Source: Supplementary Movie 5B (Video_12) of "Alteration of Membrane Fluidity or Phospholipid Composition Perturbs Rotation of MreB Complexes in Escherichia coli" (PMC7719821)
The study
The authors ask whether phospholipid composition and membrane fluidity matter for the Rod complex, the peptidoglycan-synthesizing machinery of Escherichia coli that includes the bacterial actin MreB and the membrane protein RodZ. They image fluorescently tagged MreB in living cells with altered lipids.

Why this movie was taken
FabA is needed to make unsaturated fatty acids, which influence membrane fluidity. In strain RU1504, fabA expression depends on arabinose; the strain carries MreB-mCherry (sandwich fusion) and sfGFP-RodZ. This clip is most likely the culture without arabinose (FabA depleted), paired with a clip with arabinose; which of the two it is was inferred from file order. Single panel; magenta is taken to be MreB-mCherry. RodZ is not shown. The clock, read as min:s, runs from 00:00 to 02:00 over 13 frames, about 10 s apart. Scale bar length is not stated for this movie.

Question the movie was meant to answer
How is MreB distributed in the cell, and does its signal change position over time?

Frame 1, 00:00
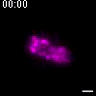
MreB, the bacterial actin, normally polymerizes into short filaments that lie on the inner face of the cytoplasmic membrane, anchored in E. coli by an amphipathic helix [PMC3163269]. RodZ connects these filaments to the peptidoglycan synthases RodA and PBP2. In other work, wall synthesis drives the patches around the cell circumference at roughly tens of nanometres per second, spreading new wall along the cylinder so the cell stays rod-shaped. A patch could therefore shift by a few hundred nanometres between frames here.

FabA is needed for the unsaturated acyl chains that keep the membrane fluid, and the movie asks whether MreB still assembles and moves when they run short. Whether this cell is the depleted one is doubtful. The clip taken to be its partner, with the same scale bar, shows a much larger, misshapen cell with very bright MreB clusters that keep their places for two minutes, which looks more like the lipid-starved state. The cell here could be the one given arabinose.

At the start, MreB-mCherry is unevenly distributed. One half of the cell body carries about three concentrated patches, two near its end and one along a side, around a dimmer interior, as expected for membrane-associated clusters. The other half holds a weaker, more diffuse signal, possibly dispersed MreB or filaments out of focus. A dim, offset junction between the halves could mean a constricting cell or two abutting cells; without an outline I can't decide. Coarse pixels hide individual filaments, and one frame says nothing about motion.

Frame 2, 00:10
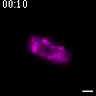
MreB at the better-defined end of the cell has probably redistributed within ten seconds. Of the two patches there, the one nearer the upper flank has faded, and most of the MreB-mCherry is now in a single elongated patch lower across the cell's width. The patch along the side stayed almost in place, so drift of the whole cell is an unlikely cause. A shift across the width is the direction expected if wall synthesis carries filaments around the circumference. The faded patch could equally have rotated out of focus or lost subunits, and at this pixel size noise or compression could also merge two patches.

In the other half, MreB still gives a broad signal, though with a dimmer region near the junction and more signal toward the flanks, hinting that part of it is membrane-bound. Faint signal along one flank now bridges the halves, which slightly favours one continuous cell, but doesn't exclude constriction or two touching cells. One interval can't separate directed motion from fluctuation.

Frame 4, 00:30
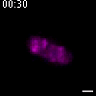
MreB stays clustered in the same two regions of the better-defined half, so these assemblies, or the sites that hold them, persist for at least 20 s. The patch near the cell end doesn't continue its apparent shift: MreB-mCherry now spans more of the width there and remains strongest at the lower side, which weakens my earlier suggestion of circumferential motion. The patch along the side, however, extends stepwise from the flank toward the cell interior. MreB filaments moving around the circumference could produce this, but so could subunit exchange or compression blurring a stationary patch.

The whole cell dims, most simply because mCherry bleaches; MreB loss or focus drift is possible. In the other half, MreB's earlier concentration along the lower flank gives way to a weak band across the width, perhaps filaments in a different arrangement. Faint signal still bridges the halves, leaving constriction versus two cells unresolved.

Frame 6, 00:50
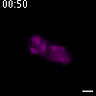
MreB along the side of the better-defined half has kept shifting in one direction: its patch sits near the flank at 00:30, further in at 00:40, and about midway across the cell by 00:50. The steps run almost purely across the width, continuing the earlier extension, which fits filaments carried around the circumference by wall synthesis better than random fluctuation does. If the scale bar is 1 µm, the shift is about 19 nm/s, close to the 16.5 nm/s average measured for MreB in E. coli [PMC7089770]. Subunit exchange between neighbouring clusters remains possible, and compression block edges make the distance uncertain.

MreB near the cell end separates into two assemblies, one staying at the lower side and one toward the upper flank. Either filaments moved apart or those between them bleached or disassembled; the continuing dimming fits bleaching.

In the other half, MreB's band across the width has dissolved, so I was probably wrong to read it as a filament arrangement. MreB is not simply diffuse there, though: a modest patch builds on the upper flank close to the junction, about one and a half times as bright as its surroundings, and could be a membrane-bound cluster. The dim junction still doesn't settle constriction versus two cells.

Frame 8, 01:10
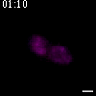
MreB along the side of the better-defined half nears the opposite flank: its patch moves further across the width by 01:00, then barely advances by 01:10. Circumferential filaments would seem to slow this way as they turn around the cell's edge, so the slowing doesn't argue against motion driven by wall synthesis, though a stalled or stationary cluster would look similar.

MreB at the cell end loses its separate patches. The lower one blurs into a band by 01:00, and by 01:10 the upper one, still clear at 01:00, is replaced by weaker signal extending inward. Filaments may have dispersed or left focus, while bleaching lowers contrast everywhere.

In the other half, MreB holds its upper-flank patch beside the junction at 01:00, where it was at 00:50, so this is more than a flicker. By 01:10 the patch has faded and the brightest signal lies farther along the same flank. A single patch would have had to travel lengthwise and unusually fast, so these are probably different assemblies. The dimmer interior suggests that some MreB here is membrane-bound.

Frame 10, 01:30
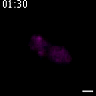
MreB carried along the side of the better-defined half has probably reached the opposite flank. Its patch moves slightly further out by 01:20, and by 01:30 only a small, weak spot remains at the lower edge near the junction. Filaments turning around the cell's edge would end up there, so this supports circumferential motion, although a fading stationary cluster could leave a similar remnant.

Toward the cell end, MreB-mCherry is concentrated again near the upper flank by 01:20, where a patch already stood at 01:00, and it stays in place at 01:30 while the lower side fades. MreB may have regrouped there, or filaments may have returned to focus, so the dispersal I suggested at 01:10 was at most temporary.

In the other half, MreB's upper-flank signal broadens, then becomes nearly uniform, so no assembly can be tracked there. Bleaching probably explains much of the overall dimming, but not the junction: its MreB signal falls in one step, from about two-thirds of the other half's brightness at 01:20 to about two-fifths at 01:30. MreB there may have dispersed or left focus. Constriction over ten seconds is unlikely, and loss of the faintest signal in display or compression could exaggerate the step.

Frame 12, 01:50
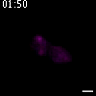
MreB in the better-defined half is now held mainly in two assemblies on opposite flanks, and neither moves clearly. The upper-flank patch has stayed nearly in place since 01:20, so not all MreB here circulates steadily; it may be paused, unattached to active synthases, or seen edge-on, where circumferential travel is foreshortened.

The spot at the lower edge sharpens by 01:40, then becomes weaker and broader by 01:50 without changing place. Calling it a small remnant at 01:30 was premature. Filaments stacking up in projection at the cell's edge could explain the brief sharpening, but so could subunit gain or a focus change, and its later position doesn't show whether motion continued. Faint signal between the two assemblies could be dispersed MreB, though compression could also link them.

MreB near the cell end fades further. In the other half it remains mostly diffuse, with a slight enrichment toward the far end at both times, too weak to call a filament cluster. General dimming still fits bleaching.

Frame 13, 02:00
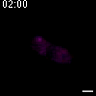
MreB keeps just one distinct assembly in the better-defined half, the upper-flank patch, which has now held its place for about 40 s while dimming. A cluster this stable is probably paused or not coupled to active synthesis, although filaments moving along the line of sight at the cell's edge would also look still. The opposite assembly at the lower edge gives way to weak, spread-out signal, so its MreB dispersed, moved out of focus or bleached below detection; where the moving patch ended up stays unknown.

In the other half, MreB-mCherry is faint and mottled, weakest toward the junction, with differences too near noise to call clusters. Signal along the upper flank still bridges the halves without settling constriction versus two cells.

Over two minutes, then, MreB here still clusters, and one patch probably crossed the cell's width while another stayed put. The clip taken as the partner, of a larger, misshapen cell, shows bright clusters that hold their places throughout. That contrast is what reduced membrane fluidity could produce if the partner is the depleted cell, so the arabinose labels must be confirmed before this cell's motion is credited to a FabA-poor membrane.

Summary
MreB filaments lie on the inner face of the cytoplasmic membrane and, through RodZ, connect to the synthases that build the sidewall. In other work, this synthesis drives the filaments around the cell circumference. Here MreB-mCherry starts as about three patches in one half of the cell body and a more diffuse signal in the other. From 00:30 to 00:50 the sidewall patch shifts from one flank to about mid-width. It nears the opposite flank by 01:10, where a weak spot remains at 01:30, so one assembly probably crossed the cell. Near the cell end, MreB blurs by 01:10, then is concentrated near the first flank by 01:20 and stays there until 02:00. The other half shows a flank patch beside the junction at 00:50 and 01:00, but no cluster that can be followed for long. The whole signal falls about sevenfold, most simply by bleaching. Whether this is the FabA-depleted cell is doubtful, because the clip taken as its partner shows a much larger, misshapen cell with static clusters. The movie therefore shows that MreB clusters and probably moves here, not that it does so in a depleted membrane.

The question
The movie answers this partly. MreB is uneven: clustered in one half (00:00, 00:30), and broader in the other, with flank enrichment from 00:50 to 01:10 suggesting membrane binding. Its signal does change position. The clearest case is the sidewall patch, which moves across the width, with almost no lengthwise shift, between 00:30 and 01:10, at about 19 nm/s if the bar is 1 µm, close to the 16.5 nm/s average measured for E. coli MreB [PMC7089770]. The patch seen from 01:20 to 02:00 is stationary. Directed motion is probable rather than shown, because 10 s gaps, coarse pixels and dimming also allow subunit exchange or focus changes. In the partner clip the pattern hardly changes over the same two minutes. Slower MreB in a stiffer membrane has been reported in Bacillus subtilis lacking flotillins [PMC7360373], so the contrast would make sense if the partner is the depleted culture. One cell per clip, with RodZ unseen and arabinose status inferred from file order, cannot establish a FabA effect.

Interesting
First, moving and stationary MreB may coexist within one half. The still patch could be uncoupled from synthesis, or moving along the line of sight at the cell's edge. In other work, over half of the bound PBP2 molecules were immobile at any time [PMC7089770], so a mixture would not be surprising. Confidence is low to moderate. TIRF at 1–2 s intervals, with and without mecillinam to block PBP2, would separate these.

Second, the two halves organize MreB differently from the first frame. They could be daughters with different Rod activity or lipids, or one half could simply lie out of focus. I am sure of the difference, not its cause. Z-stacks, the RodZ channel and a fluidity dye such as Laurdan would help.

Third, MreB is weak at the junction, and drops there from about two-thirds to two-fifths of the other half's brightness between 01:20 and 01:30, then stays low. This could be a late division site that has lost MreB, or a gap between two touching cells, with display cut-off exaggerating the drop. Other work found divisome assembly impaired but MreB localization largely spared when E. coli runs out of unsaturated fatty acids [PMC8886542], so a true division site would be less expected in a depleted cell. Confidence is low. Phase contrast with a membrane dye and labelled FtsZ would decide, and longer imaging would show whether the halves separate.

